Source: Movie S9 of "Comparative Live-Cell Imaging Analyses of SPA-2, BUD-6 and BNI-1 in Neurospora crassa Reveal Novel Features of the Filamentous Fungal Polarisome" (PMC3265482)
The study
The authors compare where three putative polarisome proteins (SPA-2, BUD-6 and the formin BNI-1) are found during development of the filamentous fungus Neurospora crassa, and examine gene deletion mutants.

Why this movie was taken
It is part of the description of the bni-1 deletion mutant (labelled "bni-1 knockout mutant" in the frames). It shows living hyphae at the leading edge of a mutant colony. In the wild type, fusion between hyphae is normally restricted to regions behind the colony margin. Single greyscale transmitted-light panel; no fluorescent marker is visible. The authors call the large compartments inside these hyphae vacuoles. The printed clock runs from 0 to 260 s; the frame interval is not stated and some frames are repeats. There is no scale bar in the frames. The exact microscope used for this movie is not stated.

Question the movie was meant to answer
Are hyphae at the colony edge of the mutant joined to one another, and what, if anything, happens to their contents over time?

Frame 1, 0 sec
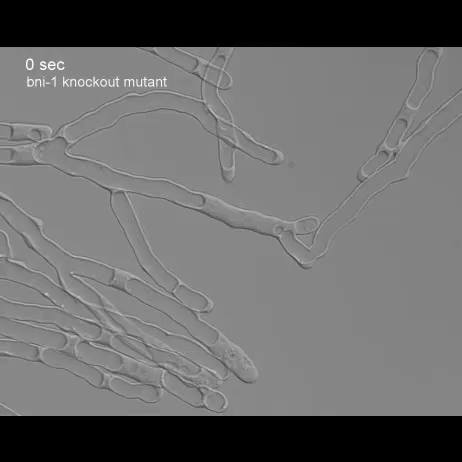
These are leading hyphae of Neurospora crassa, tubular cells that normally extend at their tips. There, secretory vesicles gather at the Spitzenkörper and deliver membrane and wall enzymes. In the wild type, the formin BNI-1 nucleates actin filaments that help organise this delivery. Behind the tip, perforated septa let cytoplasm, organelles and vacuoles move between compartments under turgor-driven flow. Fusion, which normally occurs further back, joins hyphae into a network that shares these contents. Here, deleting bni-1 tests whether hyphae at the margin are joined, and moving contents would be the best evidence of an open connection.

At time zero the mutant hyphae are heavily vacuolated. Long, smooth, rounded-ended vacuoles nearly fill many tubes, leaving a thin peripheral layer and short plugs of granular cytoplasm between them. Some vacuoles reach almost to the apex, a zone that in growing wild-type hyphae is packed with vesicles and cytoplasm, so these tips are probably growing poorly or not at all. The walls undulate, suggesting unsteady polarity. The long central hypha meets a neighbour at a sharp angle at its far end and carries a side arm toward the lower bundle. Either junction could be a fusion, a branch or simple contact; a single frame cannot show whether cytoplasm is continuous.

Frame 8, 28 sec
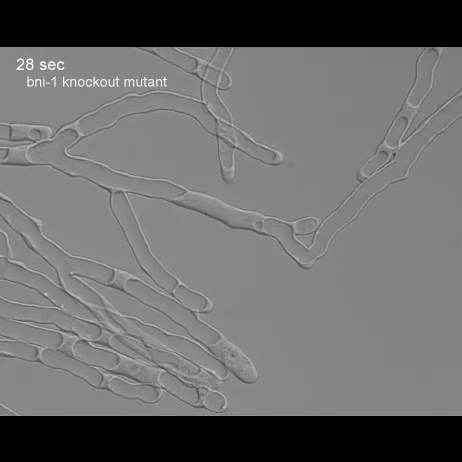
Contents of the central mutant hypha are now streaming as one column, away from the sharp-angled junction and back toward the fork. The granular cytoplasmic plug, the small round vacuole and the long vacuole behind the fork all shift the same way, fairly steadily after the first few seconds. At the fork, the long vacuole pushes one lobe into the arched hypha, where the next vacuole retreats by a similar distance, and another lobe toward the rear.

Such coordinated displacement within fixed walls suggests bulk flow down a pressure gradient rather than motors hauling single organelles. At the far junction, the vacuole lengthens into the central hypha without visibly withdrawing from the bend, so it is probably fed from the adjoining hypha. That favours an open fusion over simple contact, though local swelling is not excluded.

Vacuoles in the lower bundle slip slightly rearward, while the side arm's stay still. No tip visibly extends, so growth is not obviously driving the flow.

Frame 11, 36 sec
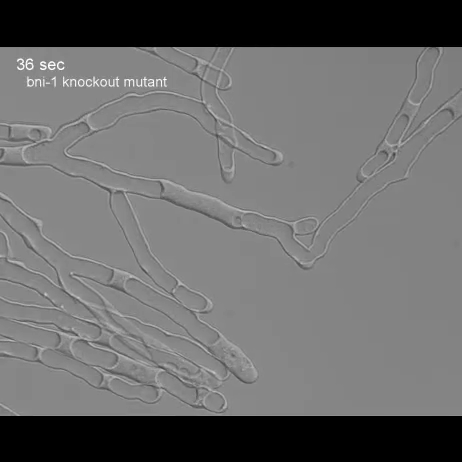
The mutant's contents are now visibly passing through the sharp-angled junction, and the stream has sped up about threefold since 28 sec. The rounded trailing end of the vacuole in the adjoining hypha has come into view, with granular cytoplasm behind it, while the same vacuole's leading end advances into the central hypha. Withdrawal on one side and advance on the other indicate one continuous vacuole threading the bend. This makes the local swelling left open earlier unlikely and shows an open passage, most simply a fusion between hyphae at the colony margin, although fusion itself was not seen.

Ahead of it, the granular plug and small round vacuole move together at a similar pace, as expected of pressure-driven bulk flow. The slanted boundary between plug and leading vacuole becomes nearly transverse, probably as the membrane deforms in the flow. At the fork, the vacuole still divides, pushing farther into the arched hypha than rearward, so the arch offers the easier outlet. The side arm's vacuoles remain still, so it is either a dead end or not openly connected.

A tiny round vacuole has also appeared in the neighbouring short-tipped hypha, where it touches the adjoining one, and the next vacuole there begins to shift rearward. This could be the first sign of a second, narrower connection.

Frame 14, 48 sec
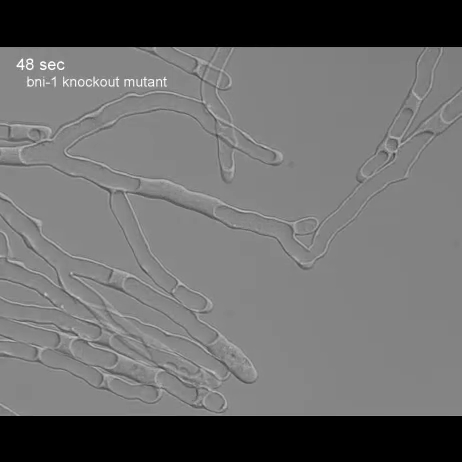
Bulk flow continues, and the mutant's vacuoles now appear to be merging as it pushes them together. The small round vacuole at the front of the junction-spanning vacuole disappears within the first four seconds, and the larger vacuole then has a single smooth leading end, most simply because the two membranes fused. In the arched hypha, the cytoplasm-filled partition between the fork's vacuole and the next one stays distinct while drifting away from the fork, then nearly vanishes by 48 sec. This is probably a second fusion, though a tilted or very thin boundary could look similar.

The granular plug keeps moving toward the fork. In the adjoining hypha, the threading vacuole's rear end follows toward the junction, with cytoplasm and another vacuole coming behind, so this hypha keeps supplying material to the central one.

The short-tipped hypha is gaining volume from its side. Its tiny round vacuole beside the contact swells until it nearly spans the tube, and the vacuoles behind it are pushed rearward while the tip vacuole stays put. Over the same time the adjoining vacuole's rear end withdraws farther than the plug advances in the central hypha, so some sap is probably leaking through a narrow fusion pore at the contact, though no pore is resolved. The side arm remains still.

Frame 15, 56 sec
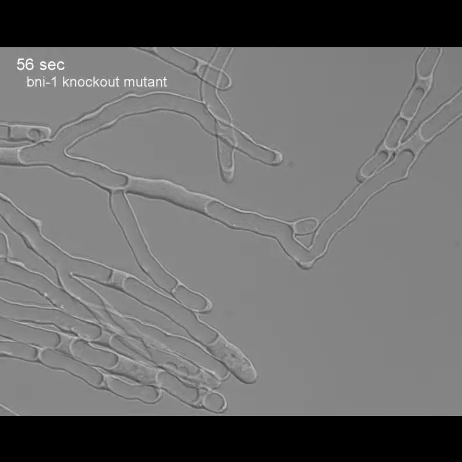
The adjoining hypha is now feeding the neighbouring short-tipped hypha faster. There, the round vacuole beside the contact becomes a long one, and the vacuoles behind it are pushed rearward. The tip vacuole neither moves nor visibly shrinks, so the added volume must enter from the side, where the two hyphae touch. Probably the junction-spanning vacuole is feeding sap through a narrow fusion pore there, though the pore is not resolved. In support, its rear end withdraws about twice as far as the granular plug advances along the central hypha.

In the central hypha, the plug still travels nearly intact to the side arm's entrance without entering it. The fork vacuole's rear lobe barely moves, so the displaced volume probably goes mostly into the arched hypha. There the partition remains absent, strengthening the case for vacuole fusion.

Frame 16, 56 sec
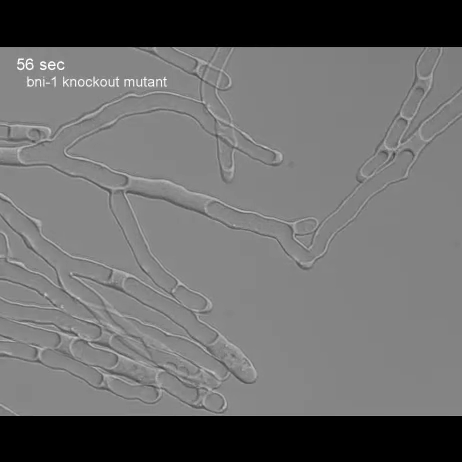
The mutant hyphae show no change here: the clock still reads 56 sec and every vacuole boundary sits where it was, so this is a repeated frame. It does not mean that the flow has paused, and it neither supports nor weakens the proposed pore into the short-tipped hypha.

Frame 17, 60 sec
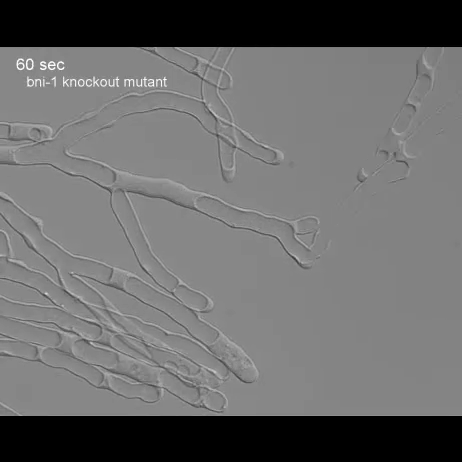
The mutant's central hypha keeps driving its contents past the fork: the granular plug and the vacuole behind it advance together, so the plug now lies across the side arm's mouth, yet the arm's vacuole stays still. The fork vacuole's rear lobe now also moves rearward, so displaced volume is no longer going mainly into the arched hypha.

The short-tipped hypha now appears to be taking in cytoplasm as well as sap. As the adjoining hypha's cytoplasmic partition reaches the contact, the newly grown long vacuole is carried rearward as a whole, and granular cytoplasm fills the space it leaves beside the contact. A pore there would behave this way, passing whichever content lies against it.

Beyond the sharp-angled junction, most of the adjoining hypha's outline vanishes in one step, leaving broken traces along its former walls. Lysis could look like this, but a burst openly connected to the central hypha should drop the pressure and reverse the flow, and no reversal or released cytoplasm is visible. An incomplete video image is therefore at least as likely. Whether these hyphae reappear intact will decide.

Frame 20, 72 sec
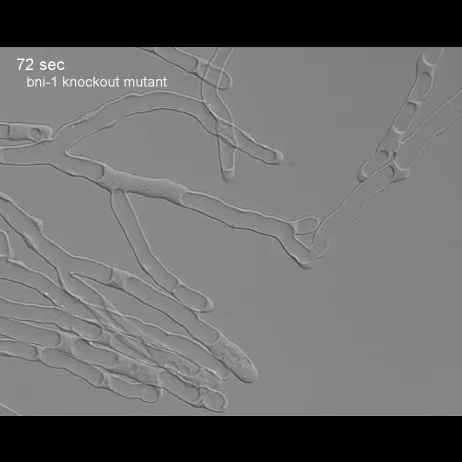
The adjoining hypha did not lyse. Its walls reappear piecemeal along their former course, the short-tipped hypha's tip vacuole regains a complete rounded outline, and no cytoplasm has spilled, so the loss at 60 sec was an incomplete image.

The central hypha, meanwhile, keeps moving its contents toward the rear trunk, but at about half its earlier speed and without reversal, as expected if the supplying hypha stayed intact and pressurised. The leading vacuole, the granular plug and the fork vacuole's rear end shift by similar distances, and that rear end is carried out of view. Most of the displaced volume therefore now travels down the rear trunk. The slowing coincides with the loss of the arched hypha as an outlet, although a smaller pressure difference would look the same. Inflow to the short-tipped hypha has also nearly stopped, with its vacuoles barely moving.

The plug slides past the side arm while the arm's vacuole keeps its rounded end at the mouth. A closed-ended branch would behave this way even if open to the trunk, since flow needs an outlet. Most vacuoles in the lower bundle are also stationary, so the pressure difference is probably confined to particular connected hyphae.

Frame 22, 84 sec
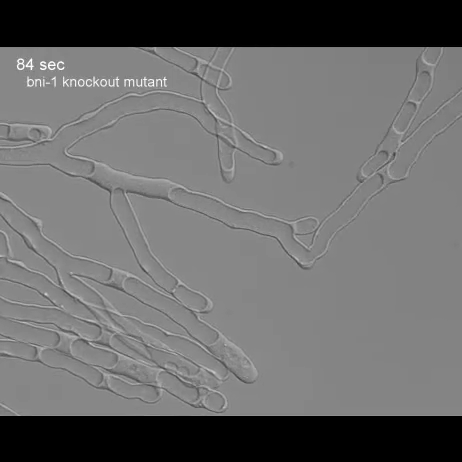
The mutant's adjoining hypha is still feeding the central one, and the contents now move through both like beads in a tube. Behind the junction-spanning vacuole, whose rear end slides toward the sharp bend, the next vacuole advances past the point where the short-tipped hypha touches, with a short partition of cytoplasm ahead of it. In the central hypha, the leading vacuole, the granular plug and the fork vacuole's near end all shift toward the fork at a fairly steady, slow pace. The persistent, unidirectional flow argues for a sustained pressure difference rather than a brief surge as the connection opened. The hypha's complete walls again exclude lysis.

The vacuoles in the short-tipped hypha stay still while flow next to them continues. With the cytoplasmic partition gone by and the next vacuole now lying against the contact, the proposed pore may be blocked by vacuole membrane, or the pressures may have equalised. The side arm's vacuole remains unmoved at its mouth, as expected of a branch without an outlet.

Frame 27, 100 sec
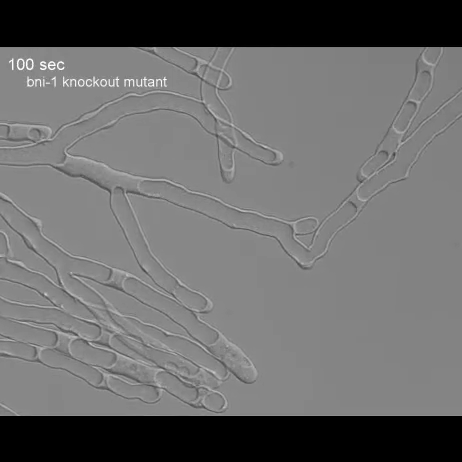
The central mutant hypha is still taking in contents from the adjoining hypha, and the column has roughly doubled in speed since 84 sec. The granular plug keeps nearly its full length as the vacuoles ahead and behind travel with it, so its cytoplasm is being carried as a body with little visible mixing or loss. The fork vacuole's trailing end has now been pushed back to the fork. The plug's next move will show how flow divides between the arched hypha and the rear trunk.

In the side arm, the thin cytoplasmic boundary between the long vacuole and the tip vacuole fades from about 92 sec, leaving only a faint trace. Neither vacuole end moves, so the two are probably starting to fuse without being pushed together by flow.

In the adjoining hypha, the cytoplasmic partition and the vacuole behind it move on beyond the contact with the short-tipped hypha, whose vacuoles stay still, so any pore there is not conducting now. One row in the lower bundle slips slightly rearward, far more slowly, suggesting a separate, weak pressure difference. No tip visibly extends, so this transport is not supplying growth here.

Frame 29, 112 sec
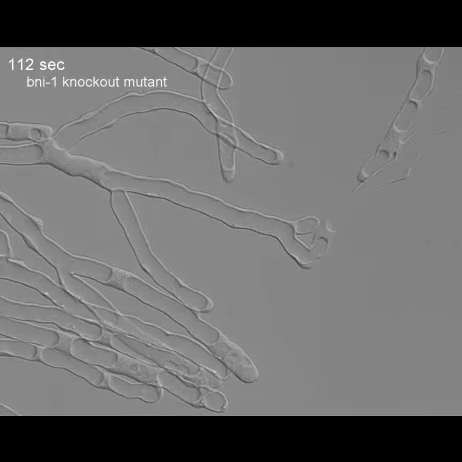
The granular plug from the central mutant hypha has reached the fork and is carried mainly into the rear trunk, which answers how the flow divides. Its front spans the fork at 104 sec. By 112 sec the vacuole ahead has a new rounded end inside the trunk, while another rounded end closes the arched hypha's mouth, with granular cytoplasm between them. The fork vacuole has therefore probably been split in two, its trunk and arch lobes separated as the plug pushed between them. The arch took much of the flow in the first minute but takes little now, so its contents are probably at a pressure close to that of the fork.

At the side arm, the vacuole behind the plug now covers the mouth, leaving a thin boundary against the arm's vacuole and no merger there. Farther along the arm, the boundary with the tip vacuole is almost gone, so those two vacuoles have probably fused.

The adjoining hypha's outline drops out as at 60 sec, again most likely an incomplete image. Its surviving partition has advanced almost to the bend, and the flow does not reverse, so that hypha is still supplying contents.

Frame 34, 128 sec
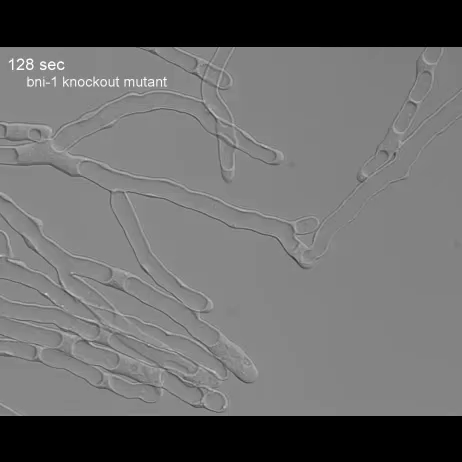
The mutant's granular plug has crossed the fork almost whole and is travelling down the rear trunk. Its front and rear boundaries advance by similar distances at a fairly steady pace, so little cytoplasm is lost into the arched hypha. A closed, rounded vacuole end stays clear at the arch's mouth, strengthening the case that the fork vacuole was split into two resealed lobes. That end first gives way slightly into the arch, then from about 120 sec pushes back toward the trunk, so the arch is not a passive dead end: its pressure probably now matches or exceeds that at the fork. The trunk remains the path toward lower pressure.

At the sharp-angled junction, the cytoplasmic partition from the adjoining hypha has entered the bend, with the next vacuole close behind. Cytoplasm, and not only vacuolar sap, therefore reaches the passage, as expected of an open hyphal fusion. The adjoining hypha's full outline returns, again excluding lysis.

In the lower bundle, one row appears to creep tipward while its neighbour slips rearward, suggesting locally independent pressure differences.

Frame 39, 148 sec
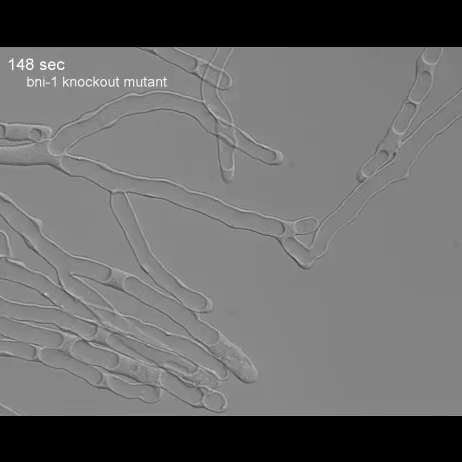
Flow through the mutant's fused hyphae continues in the same direction but is probably slowing. The cytoplasmic partition from the adjoining hypha has now cleared the sharp-angled junction and lies in the central hypha, and the next vacuole fills the bend behind it. This completes the evidence for an open passage: cytoplasm as well as vacuoles crosses intact between cells at the margin.

At the other end, the vacuole behind the granular plug advances to the fork, and the vacuole ahead leaves view down the trunk, so the plug is now almost wholly in the trunk. The leading end moves fastest in the first few seconds and then decelerates. The pressure difference may be falling, although the wider fork would also slow a given flow.

The arched hypha's vacuole keeps its closed end and bulges slightly toward the trunk, so the arch is not taking up flow. The side arm's vacuole and that of the short stub near the junction stay put, as dead ends should.

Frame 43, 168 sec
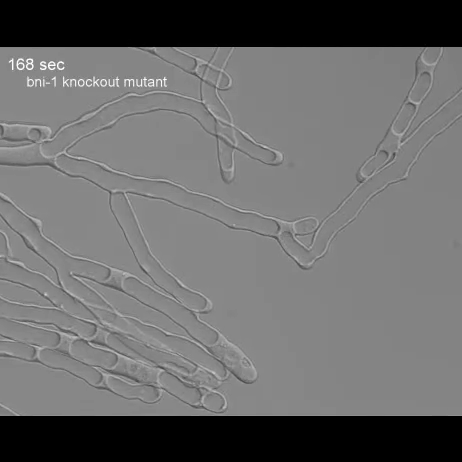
Flow through the mutant's fused hyphae has slowed to a creep but has not reversed. The long central vacuole still edges toward the trunk, and its trailing end, the cytoplasmic partition and the next vacuole at the bend follow by a similarly small distance. The column therefore remains connected, and the slowing is not confined to the wide fork. This strengthens the idea that the driving pressure difference is running down, although a partial blockage at the fork or downstream in the trunk would look similar.

The arched hypha continues to push back: its vacuole's rounded end advances into the trunk faster than the central vacuole, then slows. Probably the arch's own pressure pushes contents out as the competing stream weakens, though drag from that stream could also draw it in. The two vacuoles press close together at the fork without merging, each narrowing the other's way into the trunk.

The side arm's vacuole remains still. In the lower bundle, one row slips slightly rearward, again independently, and no tip visibly extends.

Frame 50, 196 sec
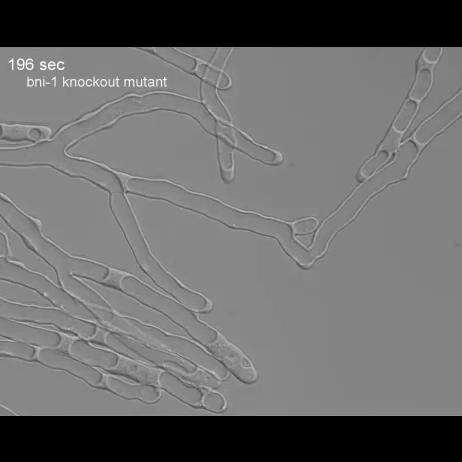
Flow through the mutant's fused hyphae has recovered to more than twice its earlier fastest speed. The vacuoles from the central and arched hyphae press together, nearly stalled, until about 172 sec. By 176 sec the central vacuole bulges across the fork, and the arch vacuole's end, with beads of trapped cytoplasm, has been pushed back into the arch. The cytoplasmic partition near the sharp-angled junction surges in that same step, then travels steadily to the side arm's mouth.

Only by 180 sec has the boundary broken up, its remnants scattering as specks inside the arch, most simply because the two vacuoles fused. Flow therefore recovered before the fusion, when the crowded fork cleared. A rise in supply pressure could have forced this, and the earlier idea of a pressure running down is weakened.

The specks drift about three hyphal widths along the arch by 196 sec, showing directly that sap now enters it. The trunk end of the merged vacuole advances at only about a quarter to a third of the partition's speed, so the arch takes the larger share. That trunk end later leaves view.

Upstream, a new partition and vacuole enter along the adjoining hypha, so supply continues. The side arm and short-tipped hypha stay nearly still.

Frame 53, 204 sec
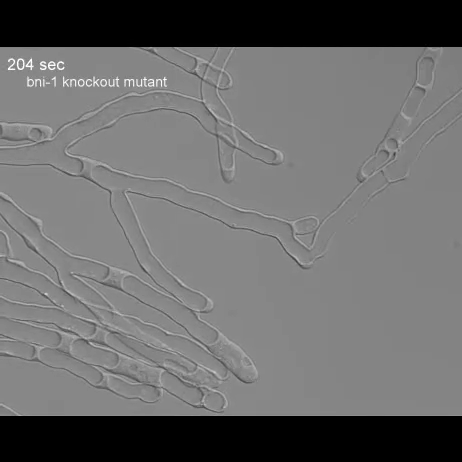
The short-tipped hypha is taking in material from its side again, just as the adjoining hypha's cytoplasmic partition reaches their contact. Its vacuoles start sliding rearward by 200 sec. By 204 sec they have moved farther, a new small round vacuole has appeared beside the contact, and the tip vacuole has stayed put. The added volume therefore most simply came through a narrow fusion pore, probably cytoplasm from the partition first and then a bud of vacuole. As in the first minute, what enters matches what lies against the contact. The pore may conduct only intermittently, perhaps plugged by vacuole membrane in between.

The main stream continues, carrying the central hypha's partition past the side arm toward the fork. The specks in the arched hypha also move on, so the arch is still taking up sap. The thin boundary across the side arm's mouth, still visible at 200 sec, is gone by 204 sec, so the arm's vacuole has probably fused with the passing one. The adjoining hypha's partly missing outline is again most likely an incomplete image, since flow does not reverse.

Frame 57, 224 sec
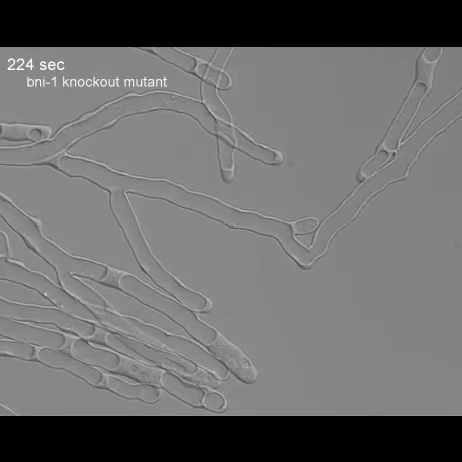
The mutant's adjoining hypha is feeding two outlets at once. In the short-tipped hypha, the small round vacuole beside the contact swells steadily into a long one, pushing the vacuoles behind it rearward while the tip vacuole stays put. This repeats the sequence seen in the first minute, so a narrow pore that conducts intermittently is now the best explanation, though it is still not resolved.

The main stream slows progressively from 204 to 216 sec, to less than a fifth of its earlier speed, while the short-tipped hypha fills. The specks in the arched hypha nearly stall too, so the arch takes up little in this period. The stream then picks up. Its cytoplasmic partition reaches the fork and becomes a narrow wedge, with the merged arch–trunk vacuole deforming around it.

In the adjoining hypha, the thin partition drifts on toward the bend and is gone by 224 sec, so the vacuoles on either side have probably fused. One vacuole now appears to run through the bend to the fork, with no boundary at the side arm, supporting the fusion proposed there. The adjoining hypha's complete walls again exclude lysis.

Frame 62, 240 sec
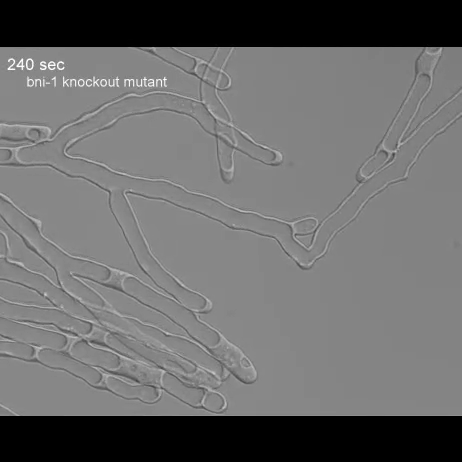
The mutant's vacuole network has rewired itself at the fork, with two vacuoles changing partners as the flow continues. By 228 sec the central hypha's vacuole bulges across the fork, squeezing the merged arch–trunk vacuole against the opposite wall. By 232 sec the trunk vacuole has its own rounded end, while no boundary separates the central vacuole from the arched hypha. Most simply, the bulge pinched the old vacuole in two and its membrane then fused with the arch's lobe, repeating the earlier splitting and merging.

The cytoplasmic partition ends up in the trunk. It moves more slowly just after the merger, then speeds up, so the trunk still offers an outlet. The arch is open again too: the specks inside it, nearly stalled before the merger, now drift farther from the fork at a speed comparable to the partition's. One vacuole now appears continuous from the adjoining hypha to the fork, arch and side arm.

The short-tipped hypha's vacuole still lengthens rearward from the contact, now slowly, while its tip vacuole stays put, consistent with a weakly conducting pore.

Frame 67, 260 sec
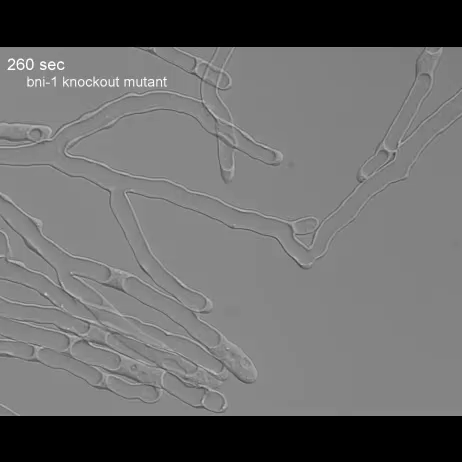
The mutant's fused hyphae carry the last visible cytoplasmic partition out through the rear trunk, with the leading end of the following vacuole still moving steadily at 244 sec and out of view by 252 sec. The trunk therefore remained an open outlet after the vacuoles merged at the fork. One apparently uninterrupted vacuole now fills the adjoining hypha, the sharp-angled junction, the central hypha and the near trunk, with no boundary at the arch or side arm. Faint specks in the arch barely advance after 252 sec, so flow into it is probably slow, but the clear sap elsewhere carries no marker and flow there may be continuing or may have stopped.

The short-tipped hypha's long vacuole no longer visibly lengthens, so the proposed pore is probably closed again or its pressures have equalised. In the lower bundle, neighbouring rows drift slightly in opposite directions, again suggesting local pressure differences.

Overall, vacuoles and cytoplasm passed between joined hyphae at this margin for at least four minutes. In wild-type colonies, peripheral tips avoid each other, fusion occurs further in, and bulk flow runs toward the edge [PMC2694278]. Loss of BNI-1 may disturb where fusion is permitted, but this movie does not show the mechanism or the fusion itself.

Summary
Hyphae of the bni-1 mutant at the colony margin behave as connected tubes through which a pressure difference probably drives bulk flow. Vacuoles fill most of each tube, and plugs of cytoplasm between them act as natural tracers. From the first seconds, contents move through the central hypha away from the sharp-angled junction. They leave by the rear trunk, with the arched hypha taking a large share in bouts (about 0–56, 176–204 and 232–244 s). A vacuole threads the junction by 36 s, and a cytoplasmic plug follows it at 128–148 s. The first plug reaches the fork by 104 s and continues down the trunk. Flow is uneven: it speeds up at 28 s, halves at 60 s and slows to a creep near 168 s, while two vacuoles press together at the fork. It surges by 176 s, as the arch's vacuole is pushed back, and those vacuoles apparently fuse by 180 s. The last visible plug has left by 252 s. By 260 s, one seemingly uninterrupted vacuole links the adjoining hypha, central hypha, arch and side arm. The hyphae stay intact and no tip visibly extends.

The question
The movie clearly shows that some marginal hyphae are joined and that vacuoles and cytoplasm pass between them. The best evidence is the vacuole crossing the junction at 28–36 s and the cytoplasmic plug crossing at 128–148 s, with the plug positions at 0, 56, 100 and 196 s showing sustained one-way transport. It answers only partly whether the connection arose by fusion. The junction was already open at 0 s, so fusion is inferred from its geometry, and an unusual branch is not excluded. With no wild type shown, the movie alone cannot attribute marginal fusion to loss of BNI-1. In wild type, peripheral tips avoid each other and bulk flow runs toward the edge [PMC2694278]; flow in the central hypha seems to run the other way, but its growth direction is inferred.

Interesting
Vacuoles seem to fuse and split within seconds under flow (about 104–112, 176–180 and 228–232 s). Two vacuoles in the still side arm also seem to merge (about 92–112 s), so flow is not always needed. Vacuoles crowding the fork may gate hyphal flow, since the surge at 172–176 s came before their fusion; a rise in supply pressure is the alternative. I am fairly confident of the fusions, less so of the splitting and gating. A vacuolar membrane marker, with vacuole-fusion mutants, would test this.

The short-tipped hypha gains volume beside its contact with the adjoining hypha in two episodes (about 28–60 and 200–240 s), while its tip vacuole stays put. Cytoplasm enters when a cytoplasmic partition lies at the contact, and vacuole when a vacuole does. An intermittently blocked fusion pore is probable but unresolved. Confocal imaging with a photoactivated cytoplasmic tracer would test it.

Vacuoles lie close to several tips, and none visibly extends in 260 s. Growth may be impaired, or pressure may be spent on internal flow. I am confident of the lack of visible extension, not the cause. Longer, calibrated imaging beside wild type, with turgor measurements, could separate these.

